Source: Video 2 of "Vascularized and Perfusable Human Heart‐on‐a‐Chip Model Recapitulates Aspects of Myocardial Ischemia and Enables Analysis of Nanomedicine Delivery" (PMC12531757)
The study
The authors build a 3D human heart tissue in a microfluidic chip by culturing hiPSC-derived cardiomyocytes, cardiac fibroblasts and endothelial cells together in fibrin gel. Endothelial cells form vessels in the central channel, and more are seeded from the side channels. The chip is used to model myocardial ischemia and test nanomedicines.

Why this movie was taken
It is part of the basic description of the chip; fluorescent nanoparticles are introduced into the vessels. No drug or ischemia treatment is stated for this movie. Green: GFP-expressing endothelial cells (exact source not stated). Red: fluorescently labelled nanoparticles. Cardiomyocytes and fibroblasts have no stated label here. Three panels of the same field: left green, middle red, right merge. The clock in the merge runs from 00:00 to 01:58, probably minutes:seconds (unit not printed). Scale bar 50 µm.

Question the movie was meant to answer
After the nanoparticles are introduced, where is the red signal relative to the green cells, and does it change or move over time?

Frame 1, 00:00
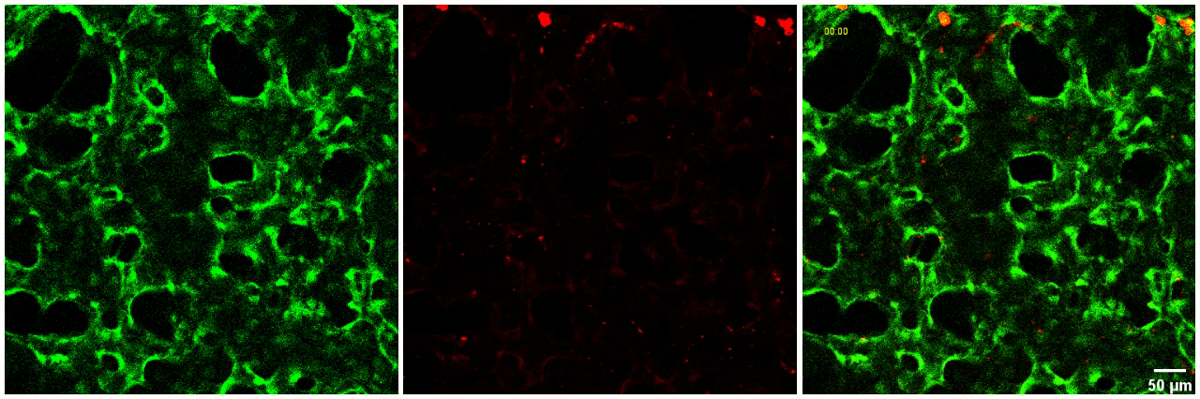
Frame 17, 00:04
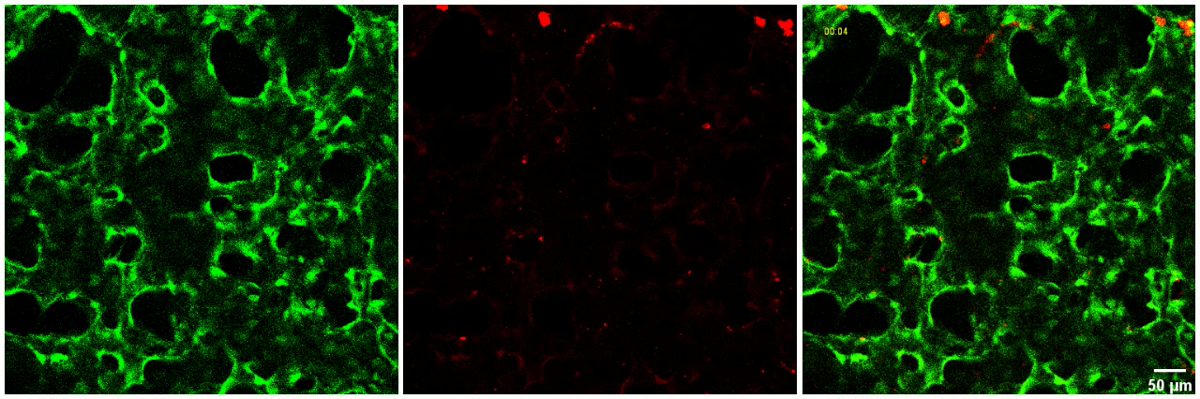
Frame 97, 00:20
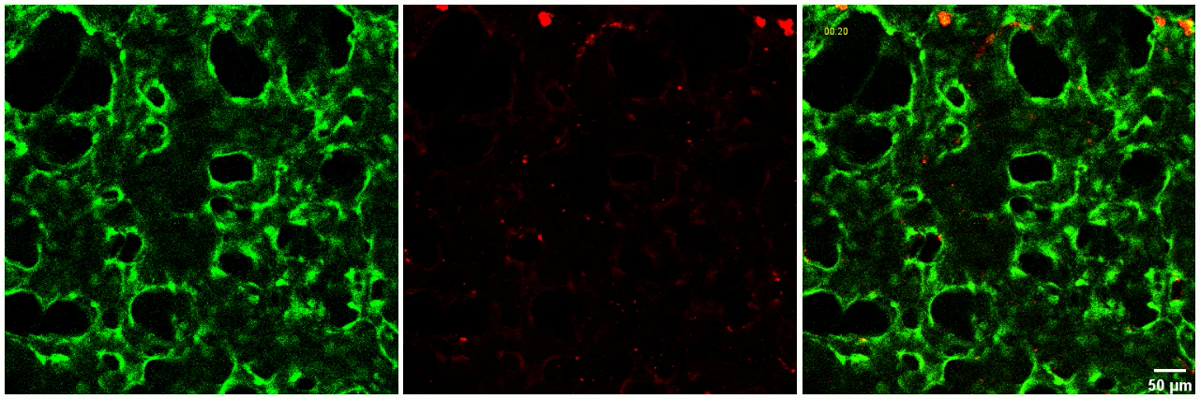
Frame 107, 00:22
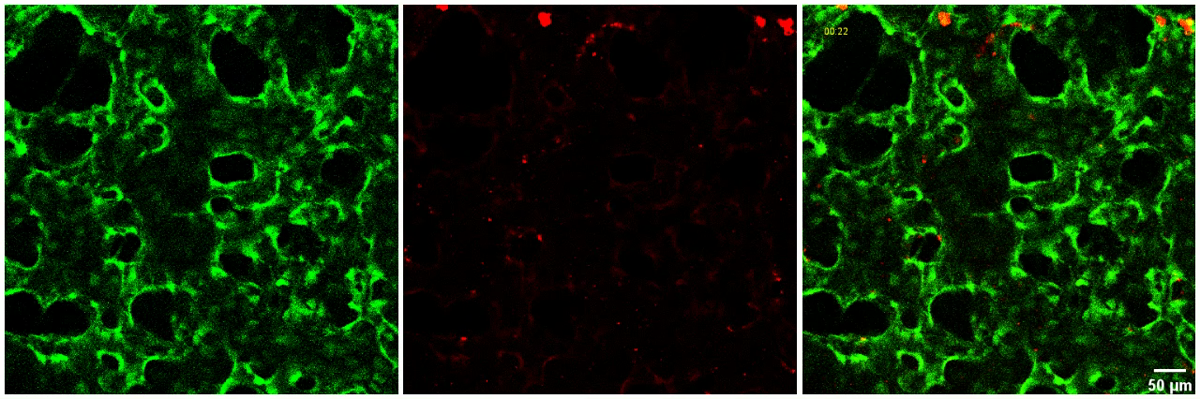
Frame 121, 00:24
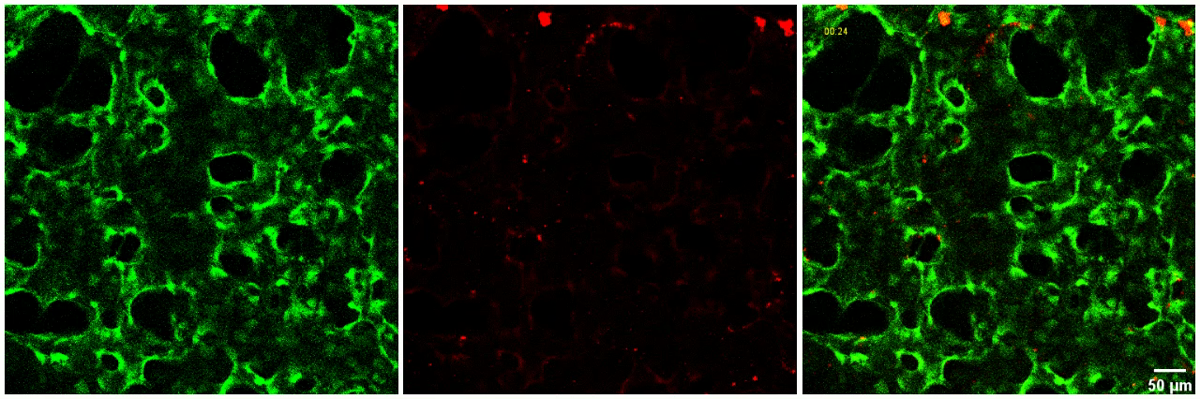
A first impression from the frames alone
The apparent vessel cross-sections are probably islands, and the lumen is the continuous haze around them. Seen: rounded dark spaces with bright endothelial margins look like lumens, but passing particles almost never enter the large ones (about 0.3% of roughly 740 puncta in about 7% of the field) and instead occupy haze and lane. Inference: the vascular bed is a flat, sheet-like lumen pierced by tissue pillars, resembling a primitive or sinusoidal plexus. If so, vessel diameter or density read from GFP holes would be inverted, and exchange surface would be the island walls. The figure excludes bulk entry but does not prove that islands contain cells.

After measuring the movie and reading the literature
Large dark holes are tissue gaps, not lumens
In one heart-on-a-chip movie, nanoparticles avoid all nine large dark holes in the vessel network and appear in the green areas around them, so those holes are most likely tissue between vessels, as the paper's own images already show.

The question is whether the round dark spaces in this endothelial network are vessels or the tissue between them. What this movie cannot test comes first: it has no depth stack, no lumen dye and no muscle-cell label, so hole contents and lumen height are unseen. A substitute test failed to help: in Supplementary Video 1, beating cells flash inside holes no more than chance predicts (42% against 38% of area, p = 0.225).

What is seen is exclusion. The file holds 60 distinct exposures with negligible drift. All nine large holes contain far fewer moving puncta than their own surroundings; eight contain none, against 11 to 44 expected locally, and the ninth has 4 against 18. Over the whole map of dark areas, 43 of 3,626 detections fall inside where 481 would by area, and no random shift of the map did as well. Removing recurring positions changes nothing.

Three results narrow this. Seventeen of 28 dark areas are not individually depleted, and a few small ones carry as many particles as expected, so a dim patch is not always a gap. Particles do not favour the haze; outside the darkest zones they are spread almost evenly. Parts of the network show few particles. Flow could not be resolved, though one particle creeps along the wall of a haze compartment at about 3 um/s.

The reading has three parts. That large holes lie outside the vessels is well supported, partly by other samples in the source paper: troponin-positive cells sit in holes between flattened, CD31-bounded lumens, and dextran fills the network while holes stay dark. That vessel measurements are inverted is not supported: the authors' binarisation takes the green network as vessel and divides its area by its length. That the bed is a sheet pierced by pillars is undecided: this section is dense, with 13% dark area, but Supplementary Video 1 has 38%, near the paper's 64.5% vessel coverage. A dense mesh of wide vessels suffices.

The nearest known result is the source paper itself. A fibrin vessel-on-chip with beads and dextran already measures extravascular space, and chick work separates tissue islands from lumen by motion. What remains new is the count of exclusion per hole. Supplementary figure images could not be opened. The observation is real, its main meaning is already visible in print, and the sheet idea needs depth stacks of this field.

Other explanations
1. Large holes are unperfused or cleared lumens. For: exclusion alone cannot tell a sealed lumen from tissue. Against: in other samples dextran fills the network and troponin cells lie in holes. About 3%.
2. Detection artefact or unlucky placement in a poorly perfused zone. Against: transients are measured above the temporal median; result survives removal of recurring positions, three intensity cut-offs, and a local control for each of the 9 large holes. About 1%.
3. Haze is interstitium holding leaked particles. Against: dextran and CD31 images; wall-hugging transit of one particle. Patchy coverage means some haze may be unperfused or out of plane. About 3%.
4. True sheet with tissue pillars. For: low-green areas are only 13% of this field; the rest is 99.98% one piece; median local width 53 to 95 um depending on cut-off. Against: the mask lumps walls, haze and other planes, and any mesh is connected; holes reach 116 um; Supplementary Video 1 has 38% dark area, near the paper's 64.5% vessel coverage. About 20%.

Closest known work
Nearest: the source itself, PMC12531757 (opened): Figs 1A-ii, 4A and 4G already give the same polarity. Left as new: only the count of particle exclusion per hole in this movie.
PMC8452600 (opened in passages): fibrin vessel-on-chip perfused with 10 um beads and 70 kDa dextran, with 'extravascular spaces (%)' measured; same reading of holes, no cardiomyocytes.
PMC8669669 (opened in passages): chick membrane mesh enclosing non-perfused tissue islands, found from temporal intensity variation of moving red cells; same logic, in vivo.
PMC10706262, PMC6026200 (abstracts only): zebrafish caudal plexus; PMC10706262 calls structures up to 4 um pillars and larger ones meshes, so the holes here (15 to 116 um) fit 'meshes'.
PMC10362508 (title and abstract opening only): vascularised cardiac microtissue on chip.

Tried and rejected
Flow direction from pair displacements: only a static peak, no preferred direction at 2 s spacing; flow unresolved, not excluded.
Cardiomyocyte enrichment in holes of Supplementary Video 1: no enrichment (p = 0.225); flashes occur in holes and network, and none of the top-amplitude pixels in the darkest decile.
Narrow-ring expectations per hole: several large holes had expectations below 6, so they were uninformative singly; replaced by a wider local control without recurring positions.
The claim for all 28 dark areas: narrowed to the 9 large ones.
Bleaching and drift: neither explains the pattern.

